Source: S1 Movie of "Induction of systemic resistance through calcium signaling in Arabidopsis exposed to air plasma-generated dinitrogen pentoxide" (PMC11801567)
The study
The authors use a plasma device to make reactive gases from air (N2O5, NO/NO2 or O3), blow them onto Arabidopsis thaliana plants, and examine calcium signals, visible damage and defence-related gene expression.

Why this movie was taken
It is the dry-air treatment, for comparison with the reactive gases. A three-week-old plant (Col-0 background, p35S-GCaMP3) expresses the cytosolic calcium sensor GCaMP3 (green, brighter when calcium rises). The whole plant is exposed to gas from a 4 mm tube, with the pot 10 mm downstream of the exit and a total flow of 2 L/min. Single panel, fluorescence stereo microscope, one image every 0.52 s. The printed clock appears to be min:s, from -00:06 to 09:54; zero is presumably the start of exposure. The length of exposure in this movie is not stated (30 s of dry air in the other tests). No scale bar is visible in the frames supplied.

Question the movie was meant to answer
Does cytosolic calcium in the plant change when the whole plant is exposed to dry air, and if so, when and where?

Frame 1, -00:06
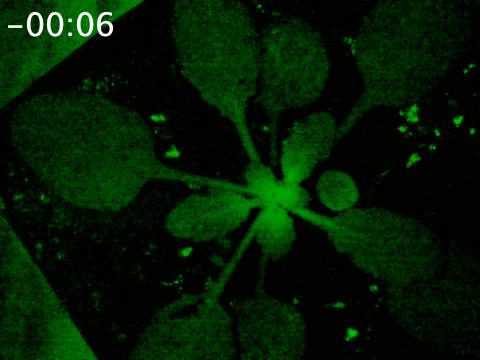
This three-week-old Arabidopsis rosette is sitting at what looks like rest, its calcium sensor dim and fairly even across most mature leaf blades just before exposure. Plant cells normally hold cytosolic calcium near 100 nM, as pumps and exchangers push it into the vacuole, ER and cell wall. Touch, wounding or oxidants can open channels that let it back in, and GCaMP3, a calmodulin–GFP fusion, brightens as it binds that calcium. In wounded leaves, glutamate receptor-like channels help carry such signals through the veins to distant leaves.

The young leaves and petiole bases crowding the shoot apex glow most. That probably reflects small, cytoplasm-rich cells and overlapping tissue, since expanded leaf cells are mostly vacuole; stronger sensor expression or higher resting calcium is also possible, and a single-wavelength sensor cannot separate these from one still frame. The small round blade beside the centre may be a cotyledon. A rounded older leaf on the far side of the apex already carries a faint, grainy vein network, which is probably fixed contrast between cytoplasm-rich vein cells and vacuole-rich mesophyll. No blade shows a bright local patch that would suggest a signal under way.

Dry air tests the stream itself: at 2 L/min from a 4 mm tube it leaves at roughly 2.6 m/s, enough to bend leaves, cool them and speed water loss. Any calcium rise here would therefore need no plasma-made reactive species.

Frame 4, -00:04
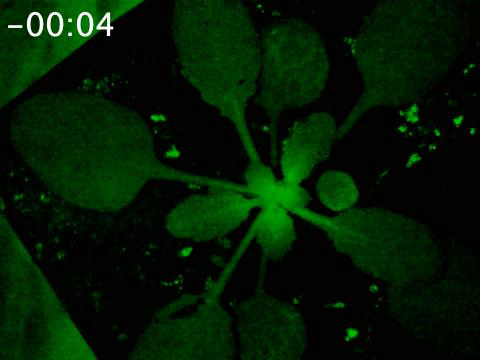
The plant is still at rest: over these two seconds no leaf blade, petiole or vein shows a GCaMP3 rise, and the leaves hold their positions, so nothing suggests that the air stream has begun to push on them. The smoother look of the blades reflects less image grain, not a calcium change.

The shoot apex and young leaf bases keep the same lead over the mature blades, and the large leaf stays slightly brighter toward its base. Steady differences like these fit fixed tissue properties, such as thickness, cytoplasmic content or sensor amount, better than a signal in progress, though a sustained difference in resting calcium remains possible. In wounded Arabidopsis leaves, calcium can rise within a couple of seconds and then spread along veins, so this flat stretch, though short, is a useful baseline for judging any response once the air arrives.

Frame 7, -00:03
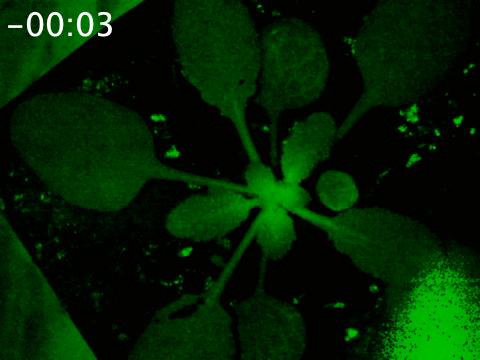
The plant itself is still at rest: GCaMP3 stays dim and even in every blade and petiole that remains readable, the young leaves at the apex keep their steady lead, and no leaf has shifted. The intense glow that appears within about a second over the outer end of one leaf and its dim neighbour is very unlikely to be calcium. It ignores leaf margins, spilling across both blades and the dark gap beside them, whereas a calcium rise would be confined to living tissue and often follow veins. It is probably a bright, out-of-focus object entering above the plant, perhaps the gas tube being positioned.

It hides the tissue beneath, so calcium there cannot be judged. The uncovered base of that leaf, including its midvein and petiole, has not brightened, so no signal is seen travelling toward the apex.

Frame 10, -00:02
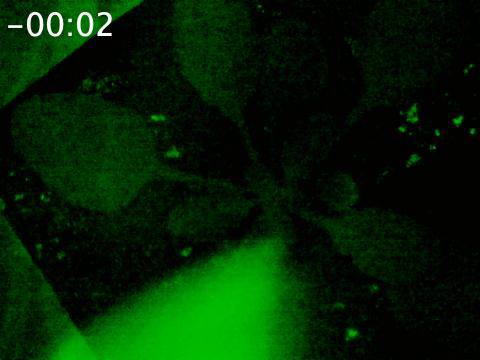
The plant gives no sign of a calcium response; GCaMP3 cannot be read reliably here, because the intruding object now hides the two leaves nearest it and reaches almost to the rosette centre. The leaf whose outer end was covered a second ago is exposed again, dim and even, which supports the reading that its glow belonged to the object.

The shoot apex and young leaves have lost their bright lead, but a calcium fall is an unlikely cause. Resting cytosolic calcium is already low, and the dimming cuts across one mature blade, leaving one side brighter than the other, and also weakens some non-living soil particles. The object, probably the gas tube or whatever holds it, most likely blocks part of the excitation or emitted light. The leaves still in view keep their positions, so there is no sign of touch or airflow. A small calcium change beneath the shadow cannot be excluded.

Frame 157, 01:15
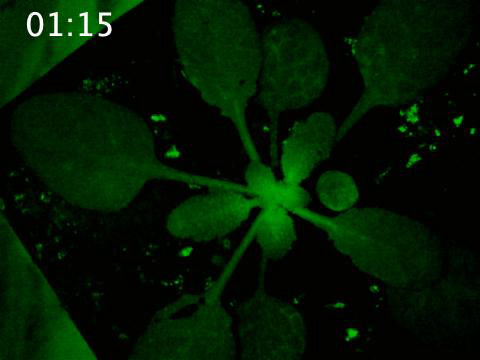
One mature leaf now shows a local GCaMP3 rise, while the rosette as a whole sends out no wave. The responder lies between the rounded older leaf with the vein network and the small round blade. Its blade base and one margin begin to brighten at about 00:40–00:50, first as separate spots. By 01:15 its brightest patches stand roughly 1.6 times above their level at 00:27, and the glow is beginning to follow veins. Nearby soil and the pot stay level, so this is not a change in lighting, and calcium entering or being released in cells along those veins is the likeliest reading.

The delay and patchiness could fit a mechanical response to the air: brushed Arabidopsis leaves show GCaMP3 rises around trichomes about 1 min after stimulation [PMC8904797]. No trichomes are resolved here, however, and a spontaneous signal is possible. The midvein of the mature leaf beside the small round blade also strengthens slightly.

The object has gone by 00:00 and the apex regains its lead, which confirms shading. The leaf with a gap near its base stays shaded a few seconds longer. No burst of calcium appears in the first 12 seconds, and no leaf moves visibly in an air stream. After wounding, systemic leaves respond by about 20 s and peak near 60 s [PMC12411437], and nothing that strong or widespread occurs here.

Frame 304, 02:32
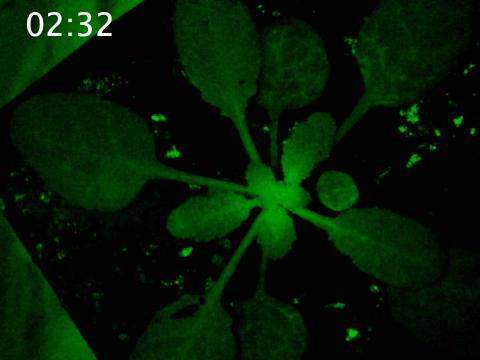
The local calcium signal in the one responding mature leaf reaches its height and begins to subside. Its basal veins and margin are brightest from about 01:45 to 02:10, when the strongest patches show roughly twice the GCaMP3 signal they had at 00:27, and they are slightly dimmer by 02:32. The glow fills a vein-linked mesh across the lower blade but does not travel down the petiole as a front or ignite the neighbouring leaves. A rise over about a minute and a slower decline suggest that channels opened in scattered cells and that pumps and exchangers are now clearing the calcium. Air movement is a plausible trigger, but the movie does not show the cause.

A second, gentler change is under way. The young leaves around the apex and the mature leaf beside the small round blade have gained roughly 10–20% over their level just after clock zero, while pot and soil have not. The large mature leaf opposite has not gained, although veins near its base stand out a little more.

The rounded older leaf beyond the apex keeps the vein network it had before exposure, so that pattern is fixed contrast rather than a response. The leaves hold their positions, and there is still no strong systemic signal.

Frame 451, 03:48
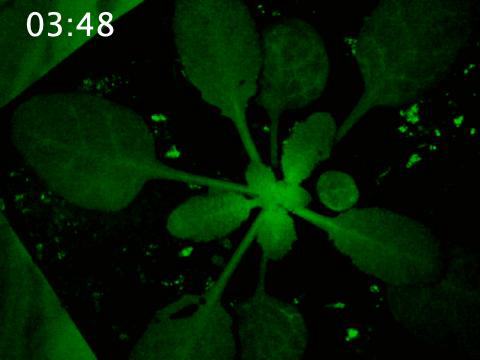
The local signal in the responding mature leaf fades over these 76 seconds, its bright basal mesh losing most of its added GCaMP3 glow by 03:48. The cells there are probably restoring resting calcium, because pot and soil do not dim with them.

Most of the other blades are brightening slowly instead. Judged against pot and soil, the young leaves and the mature leaf beside the small round blade now stand roughly 20–30% above their level just after clock zero, and the large mature leaf opposite has begun to gain, its midvein and side veins a little clearer. No edge of brightness moves along a petiole or across a blade. That gradual, nearly rosette-wide course differs from a wound-type vein signal, which reaches systemic leaves within about 20 s [PMC12411437].

A modest calcium rise is possible, perhaps from cooling or water loss, but the blue excitation light is another candidate, since it can raise cytosolic calcium through phototropins and move chloroplasts aside within minutes [PMC4915525], which might let more sensor light escape. The leaves keep their outlines, with no sign of drooping or curling.

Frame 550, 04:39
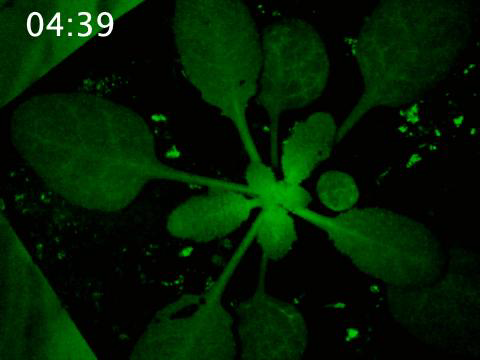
The rosette continues to brighten slowly over these 51 seconds, without a travelling calcium front. A small step near 04:08 appears in leaves, pot and soil alike, so that part is a lighting or display change and not biology. Beyond it, GCaMP3 still gains relative to the pot: the large mature leaf opposite the small round blade, slow to respond, is now about 15% above its level just after clock zero, and the young leaves and the mature leaf beside the small round blade are about 25–35% above.

The gain involves mesophyll as well as veins and has no base-to-tip order, so it does not look like a signal arriving through the vasculature. A mild, shared rise in cytosolic calcium would fit, but so would a slow optical change in the leaf, such as chloroplasts moving under the excitation light. A single-wavelength sensor cannot tell them apart.

The leaf that signalled earlier has lost most of its patchy glow and now brightens with the rest. The shoot apex remains brightest but hardly changes, and the leaves show no wilting.

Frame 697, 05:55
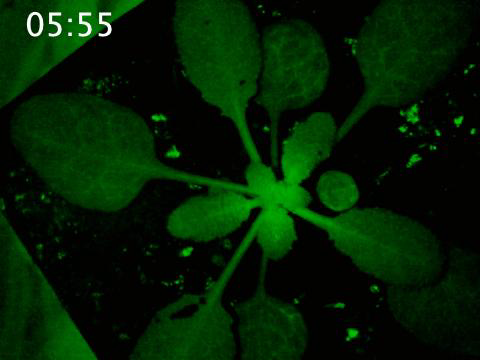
The slow GCaMP3 rise in the blades is losing pace. Over these 76 seconds most mature leaves gain only a few per cent more relative to pot and soil, while the dim leaf partly hidden behind the mature leaf beside the small round blade gains most clearly. By 05:55 most blades stand about 20–35% above their level just after clock zero. The pot also brightens by several per cent, so part of what meets the eye is a lighting or display drift.

A levelling curve suggests that the leaf cells are approaching a new steady state. If calcium is responsible, entry and removal may be coming back into balance at a slightly higher cytosolic level; if chloroplast movement is responsible, it may be reaching its end point. The lack of a front, or of any order from veins to margins, still argues against a systemic wave.

The small round blade has gained only about 6% and the apex little or nothing. The blades hold their positions, so the brightening does not accompany wilting.

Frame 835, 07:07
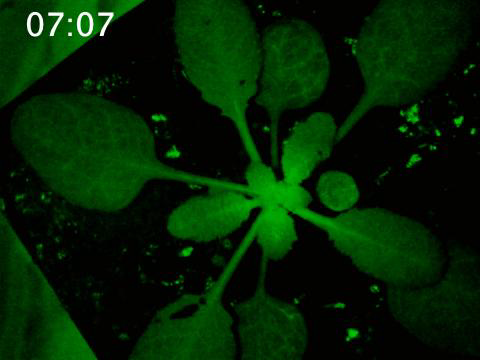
The plant reaches its brightest appearance around 07:07, but much of the gain over these 72 seconds is shared by the pot and therefore is not calcium. Relative to the pot, the blades add only a few per cent, leaving most of them about 20–40% above their level just after clock zero. The small round blade shows less than 10% and the apex almost none. No front travels along a petiole or vein.

One mature leaf has a small dark gap near its blade base. If this is a hole or tear, the cells around it are not signalling as a fresh wound would, since the blade has brightened as a whole and no bright rim forms.

Seven minutes in, drying is the effect of the air most likely to act slowly. In other work, guard cells can show calcium transients as stomata close, but such small, scattered cells could not be resolved in whole-leaf fluorescence. The blades keep their outlines, so any water loss has not caused visible wilting, and the cause of their slow brightening stays open.

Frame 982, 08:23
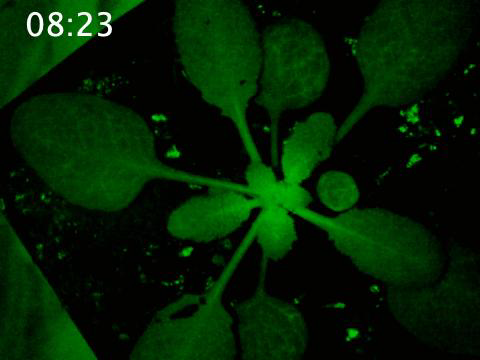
The plant's slow brightening has ended. The blades look dimmer by 08:23 than they did around 07:30, but pot and soil dim in proportion, so this is not calcium being cleared. Relative to the pot, most blades stay level at about 20–40% above their signal just after clock zero, and no front moves along a petiole or vein. A plateau suggests that leaf cells have settled at a slightly higher calcium level, or that a slow optical change in the leaf is complete.

The dark gap near one blade base keeps its shape and still has no bright rim. If it is a hole, it is probably an old one whose edge cells have sealed or died, not a fresh wound.

The sensor limits how far this can be taken. GCaMP3 binds calcium with a dissociation constant of several hundred nanomolar, so near the roughly 100 nM typical of resting plant cytosol its signal is not proportional to calcium, and the size of any shift cannot be read from the brightness. The leaves hold their outlines, with no sign of wilting.

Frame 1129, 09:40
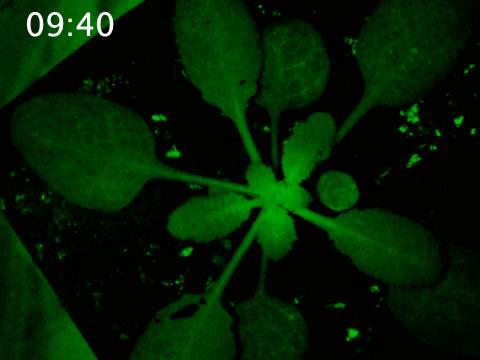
The plant holds its plateau over these 77 seconds, with no new calcium signal. The general dimming continues to about 09:30 in plant, pot and soil together, then a small step brings all of them up. At the low point pot and soil are back within about 5% of their starting brightness, whereas ordinary leaf tissue is still about 20–30% brighter than just after clock zero. This is the clearest sign that the slow gain belongs to the plant and is not simply lighting.

The rounded older leaf beyond the apex keeps its vein network in place, as it did before exposure, so this remains fixed tissue contrast on which a general gain is laid. No front moves along a petiole or vein, and the patchy signal in the one responding leaf has not returned in its former strength.

Touch-evoked calcium rises are typically local and transient, so the earlier episode in that single leaf could have been one. The later, lasting gain has no such course and may instead reflect adjustment to drying, cooling or continuous excitation light. The blades show no visible wilting.

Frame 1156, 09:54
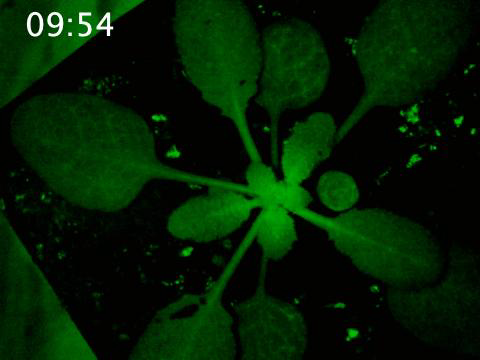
The plant ends the movie on its plateau: over these last 14 seconds GCaMP3 does not change beyond what pot and soil do, stays brightest at the shoot apex and young leaf bases, and no front travels along a petiole or vein. Fine lines in the large mature leaf opposite the small round blade come and go between moments, too fast and undirected for calcium moving through veins, so image processing probably contributes.

The answer to the movie's question is therefore mixed. Dry air is followed by no strong, long-distance calcium wave and no wilting, but one mature leaf gave a patchy signal within about two minutes, and most blades finished modestly brighter than they began. Neither change can be pinned on the air. No leaf was seen moving in a stream, no untreated plant is shown, and the excitation light was on throughout. The local rise does show that this plant's sensor can change visibly; it does not show how strongly it would respond to a plasma-made gas.

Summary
Resting plant cells hold cytosolic calcium near 100 nM by pumping it into vacuole, ER and cell wall. Touch, wounding or oxidants can open channels that let calcium back in, and GCaMP3 brightens as it binds calcium. At -00:06 the rosette looked at rest, with sensor signal strongest at the shoot apex and young leaf bases. At -00:03 to -00:02 an object, probably the gas tube, hid some leaves and shaded the apex; it was gone by 00:00, and no burst followed in the next 12 seconds. From about 00:40, spots at the base and margin of one mature leaf brightened, spread into a vein-linked mesh, peaked at about 01:45–02:10 at roughly twice their 00:27 level, and faded by about 04:00. Meanwhile most other blades brightened slowly, levelling off after about 06:00 at some 20–40% above their starting signal relative to pot and soil. A further brightening and dimming around 07:15 was mostly shared by the pot. No front crossed the rosette and no blade visibly wilted.

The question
After dry air, no strong or long-distance calcium wave appears. The changes are a patchy transient in one mature leaf at about 00:40–04:00 and a small, slow gain in most blades. In the companion movies, N2O5 and NOx each raised whole-plant signal about threefold within roughly 75 seconds, whereas here it stayed within about 10% of its start for the first four minutes. The movie does not show whether air caused either small change: airflow is never visible, its duration is unknown, there is no untreated plant, and the display is not calibrated to calcium. Tissue hidden at -00:02 could not be judged.

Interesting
1. Only one mature leaf gave a clear transient. Mechanical stimulation is plausible, since brushed leaves show GCaMP3 rises around trichomes about 1 min later [PMC8904797], but a spontaneous signal is possible (low to moderate confidence). Repeats with a measured air jet aimed at one leaf, and a no-air control, would test this.

2. Most blades gained signal slowly and kept it, while pot and soil returned to their starting brightness. Mild calcium elevation from cooling or drying could do this; so could the blue excitation light, acting through phototropin-driven calcium or chloroplast movement [PMC4915525]. Untreated round leaves in the local-exposure movie stayed roughly flat through equally long imaging, so light would not act equally on all leaves. Imaging an unexposed plant, and one with calcium-insensitive GFP, would separate these.

3. The apex and young leaf bases outshine mature blades, and a rounded older leaf shows its vein network before exposure. Denser cytoplasm and overlapping tissue probably explain both (moderate confidence). A ratiometric calcium sensor would separate this from higher resting calcium.

